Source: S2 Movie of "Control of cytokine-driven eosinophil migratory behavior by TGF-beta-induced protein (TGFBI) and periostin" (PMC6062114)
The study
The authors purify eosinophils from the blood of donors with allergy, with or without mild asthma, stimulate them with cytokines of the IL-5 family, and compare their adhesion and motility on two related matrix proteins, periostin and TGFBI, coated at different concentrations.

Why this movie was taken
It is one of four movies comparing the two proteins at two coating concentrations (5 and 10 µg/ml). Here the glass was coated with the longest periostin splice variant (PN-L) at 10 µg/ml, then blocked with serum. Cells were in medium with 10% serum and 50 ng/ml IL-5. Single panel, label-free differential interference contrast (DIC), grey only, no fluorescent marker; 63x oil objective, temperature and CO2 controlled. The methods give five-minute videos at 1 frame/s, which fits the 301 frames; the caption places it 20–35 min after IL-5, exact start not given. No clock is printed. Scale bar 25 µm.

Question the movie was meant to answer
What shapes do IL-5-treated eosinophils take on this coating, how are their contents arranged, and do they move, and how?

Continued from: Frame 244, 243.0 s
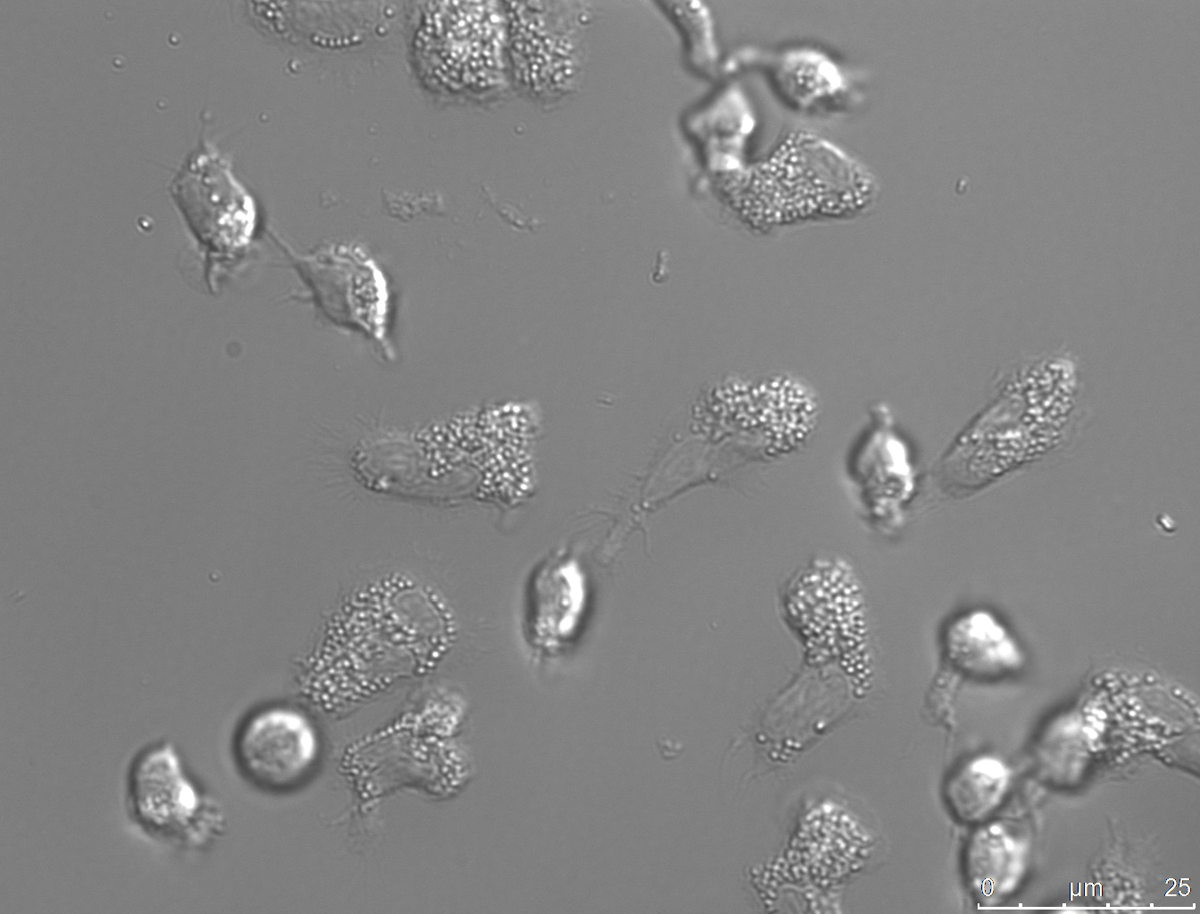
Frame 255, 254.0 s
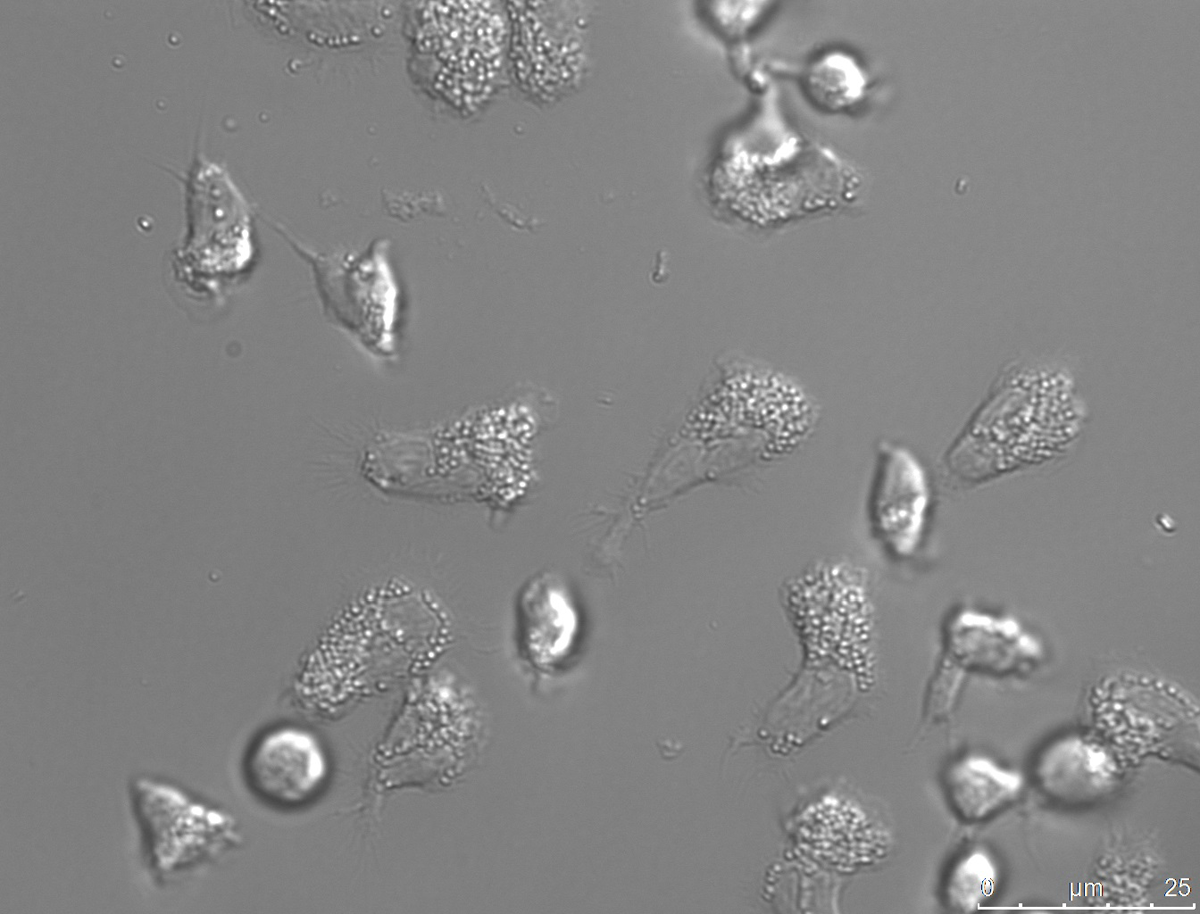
The eosinophils are settling onto single fronts again, and losing sides give way. The flat cell beside the drifting round one ends its two-lobe contest: granules and cytoplasm merge into one broad lobe that reaches its neighbour, while the far side retracts about 4 µm to a narrow tail. The far-left arrival flattens its ruffled front into a triangular body. The upper cell of the upper-left pair broadens its formerly thin lower end into a ruffled sheet as its opposite end draws in.

Traction still varies. The compact knobbed cell travels about 4 µm (roughly 23 µm/min) and absorbs its knob, whereas the tethered cell flattens into a ruffled front that gains 2-3 µm with its stalk still holding. Actin growth there probably outpaces release from periostin.

At upper right, one cell spreads its front over its granule-rich neighbour, stretching a narrow neck behind it. In the lower-right cluster, the overlapping cell rounds up and partly withdraws, so contact outcomes differ. The round cell still drifts, unspread.

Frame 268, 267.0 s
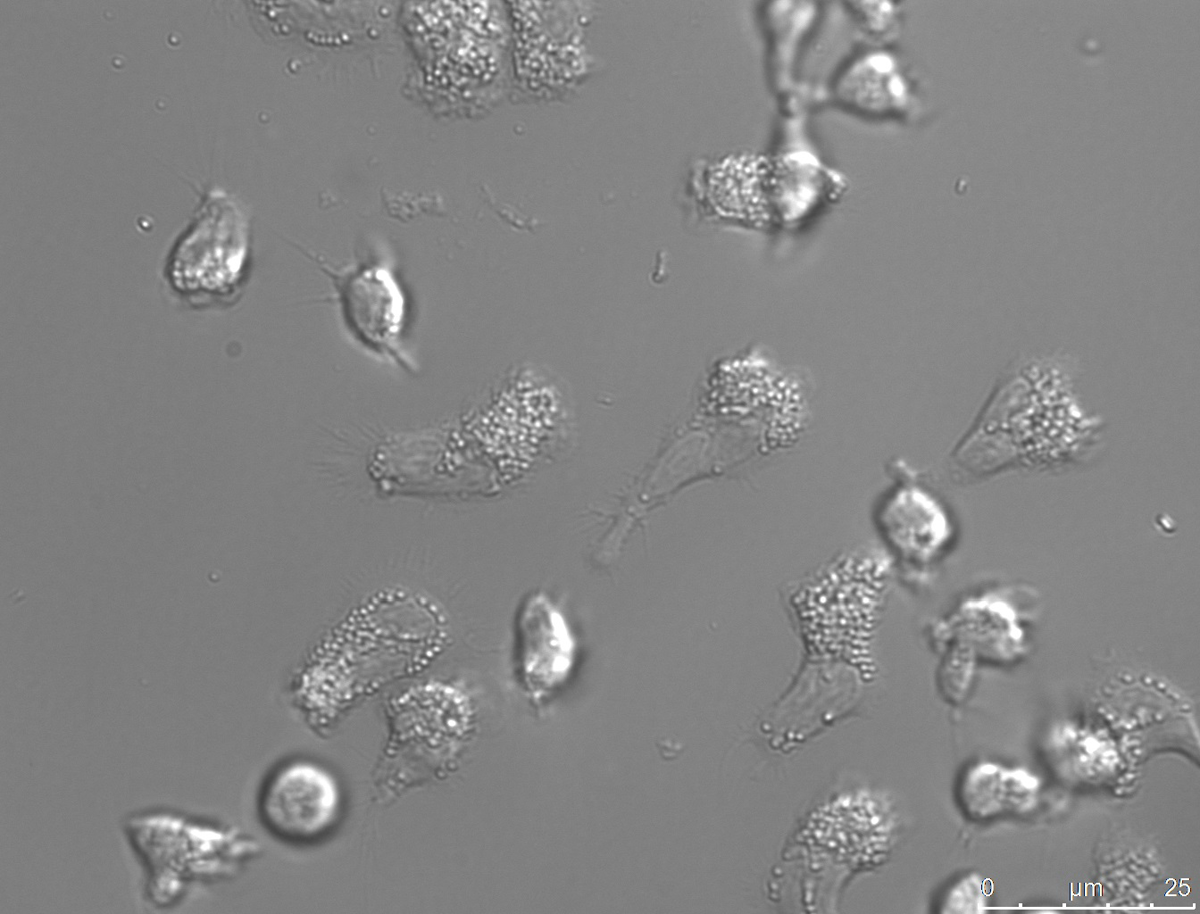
The eosinophils' contraction overtakes several long-held rears, and cells climb over one another as they crawl. In the upper-left pair, the cell with the stubborn tail draws its cytoplasm in by about 4 µm and rounds up, leaving only thin retraction fibres; its neighbour also pulls in its rear about 4 µm with little frontal gain. The tethered cell's stalk now shortens and swells into a knob, its foot shifting about 3 µm, so the periostin anchor is probably slipping under myosin tension.

At upper right, the overlapping cell pours about 5 µm across its flatter neighbour on a lengthening neck, using that cell as its substrate. The neighbour crowds its granules toward the uncovered side, which edges outward.

The compact knobbed cell rounds up and re-forms a knob at its rear, so that structure comes and goes. The flat pair separate as the lower cell's tail withdraws, and granules clear from a probable nuclear oval in the upper one. The round cell drifts about 4 µm, still unspread.

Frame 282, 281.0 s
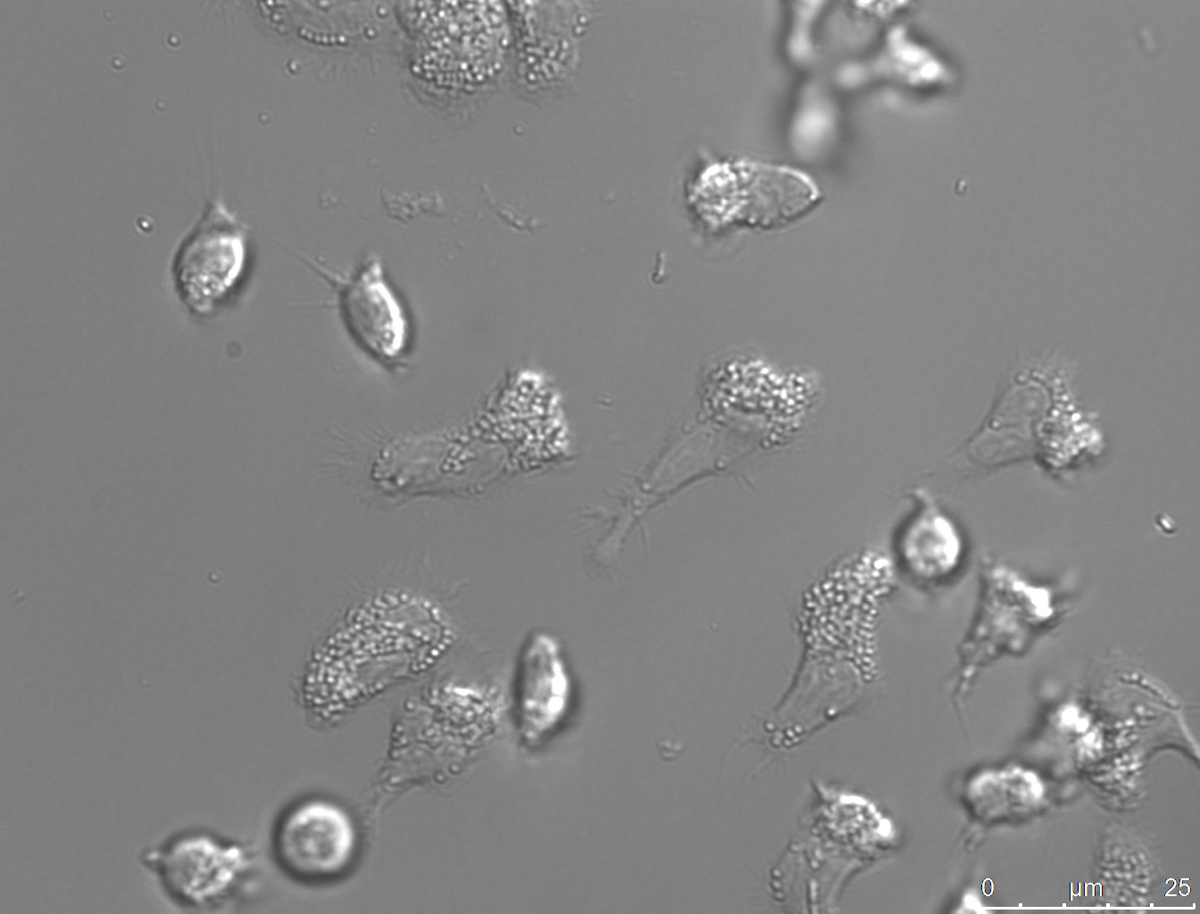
Contraction now undoes several advances, and granules and clear cytoplasm separate within seconds. At upper right, the eosinophil that had climbed its neighbour pulls its front back about 8 µm in 14 s and lifts out of focus as a rounded bulb, so the overlap gave it no lasting grip. Once uncovered, the neighbour packs its granules toward the far end over about 5 s, leaving a smooth compartment with a sharp tip. The cell at right likewise crowds its granules into one corner, exposing a probable nuclear oval, with little net travel. Cortical contraction probably drives both shifts.

Other outcomes differ. The tethered cell absorbs the knob on its stalk and reopens a ruffled front, still trailing a thin tail, so the knob was transient. The lower flat cell broadens about 3 µm toward the narrow cell, which itself crawls about 5 µm (roughly 22 µm/min). The far-left arrival instead folds in its triangular body and rounds up. The round cell drifts nearly 5 µm, still unspread.

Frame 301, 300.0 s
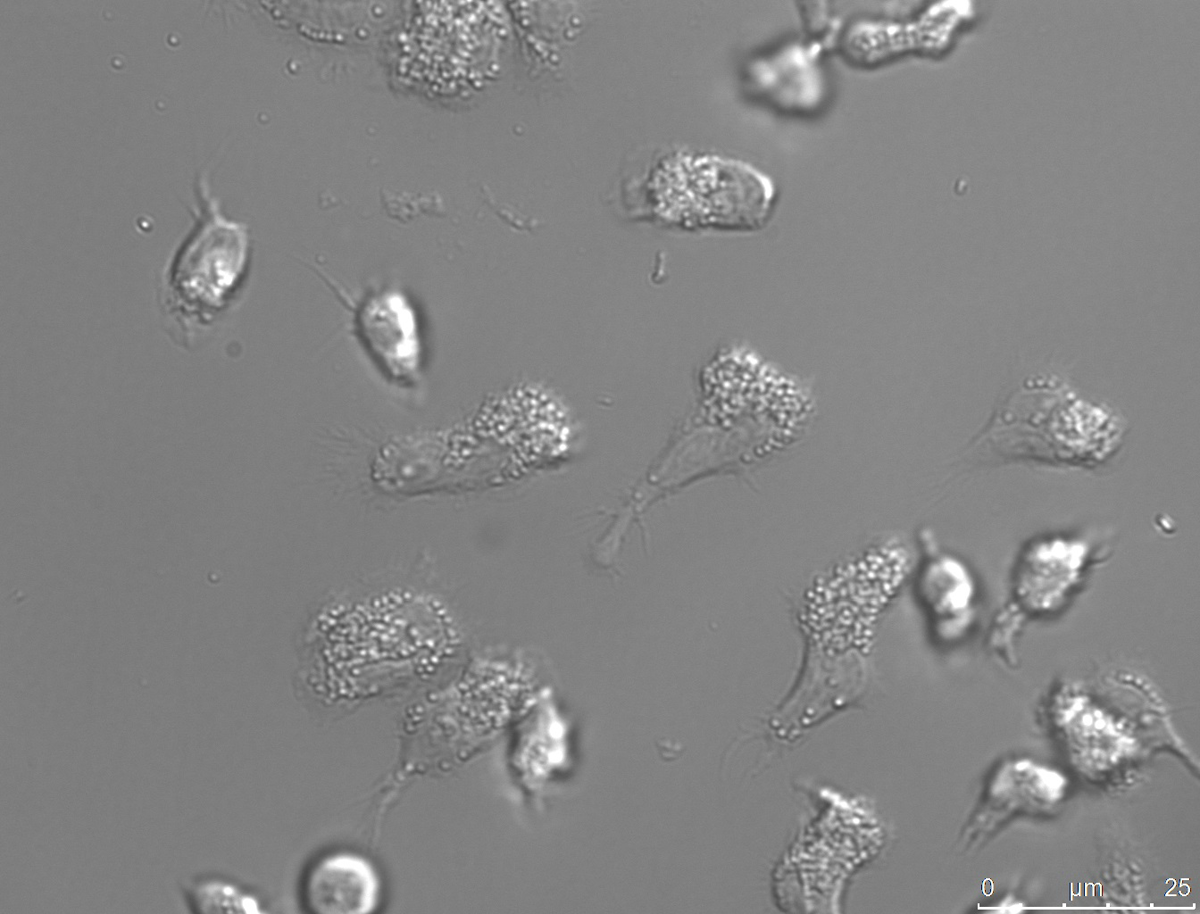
A long-held anchor finally gives way. The tethered eosinophil's body pulls away behind a ruffled front; between about 284 and 290 s its thin tail end comes loose, and the stalk follows as a stubby knob. The tip travels about 8 µm and the body roughly 5-6 µm, so myosin pull has probably broken the integrin-periostin grip while a front was ready to use the slack. The central spread cell's rear foot, by contrast, still has not moved.

At upper right, the granule-segregated cell lets granules flow back into its smooth compartment, then crawls 5-7 µm behind a new clear sheet, its sharp tip now a blunt rear. The lower-margin cell also fills its clear side with granules, so these compartments remain labile. The knobbed cell, now beside the elongated spread cell next to the tethered one, moves about 5 µm (roughly 16 µm/min), knob last.

The lower flat cell pushes its front out until it meets the narrow cell, which ruffles and slides along it. In the lower-right cluster, one cell loses its link while its neighbour spreads over the right-margin cell. The far-left arrival shifts in nearly the same direction as the unspread round cell, so part of its travel may be passive drift.

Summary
IL-5-treated eosinophils on periostin are polarised but unstable. Actin probably builds their fronts, myosin probably contracts rears and moves cytoplasm, and integrin grip decides which end yields. Most were already adherent and asymmetric at 0 s. By 24-41 s some travelled while tails held others. The long-tailed cell shortened its rear by about 14 µm by 68 s and left a strand behind.

Competing lobes were resolved by draining granules from one into another (68-125 s), and linked cells snapped apart near 133 s. From 160 to 243 s, cells repeatedly rounded, repolarised and climbed over or left neighbours. The tethered cell came free at about 284-290 s. The most persistent anchor is the central spread cell's: its rear foot stays in place from about 50 s to the end, while its front gains only about 5-7 µm after 110 s.

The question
The movie answers this partly. Shapes are clear: flat cells with granules beside a granule-poor region, compact knobbed or tailed cells, and a few round ones (0, 110, 300 s). Granules usually lie toward the front with probable nuclear ovals behind. This arrangement lasts in the central spread cell (50-300 s), the bilobed cell to its left (173-300 s) and the former long-tailed cell (about 75-180 s). Knobs are less stable: many come and go within seconds, although one compact cell carries a rear knob or tapered tip for most of 0-218 s. Without a DNA label, nucleopods remain candidates.

Cells do move: the bilobed cell's front gains about 20 µm in 300 s (roughly 4 µm/min), its rear following later. Compact cells average about 12-18 µm/min, with bursts above 20. In the companion movie on 5 µg/ml periostin most cells are compact with a rear knob, and outlines overlap less after 60 s (about 15% against 38% here, partly because they are smaller). That fits stronger holding on the denser coating, but one movie of each cannot prove it.

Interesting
1. Five compact cells and the round cell share a general direction, reaching about 20 µm/min in the round one, while attached debris stays nearly put. Yet three other compact or tethered cells go across or against it, one covering about 30 µm between 33 and 150 s. At 186-206 s the round cell, touching a neighbour, stays behind while the far-left arrival advances about 8 µm. Crawling therefore dominates in several cells, and weak flow may add a bias. I am moderately sure. Test with tracer beads, a sealed chamber and contact imaging by interference reflection.

2. The long-tailed cell's strand persists from 90 s to the end. It began as a side branch of the tail and could be torn membrane holding integrins, perhaps a cue for later cells. Its origin is fairly sure, any signalling speculative. Test with a membrane dye, αM staining and tracking of cells that cross it.

3. Granules surge into clear sheets or smooth bulges within about 8 s, sometimes before a turn. Pressure-driven flow may help select fronts. The surges are clear, the cause uncertain. Test with actin and granule labels, and by inhibiting myosin or Arp2/3 separately.

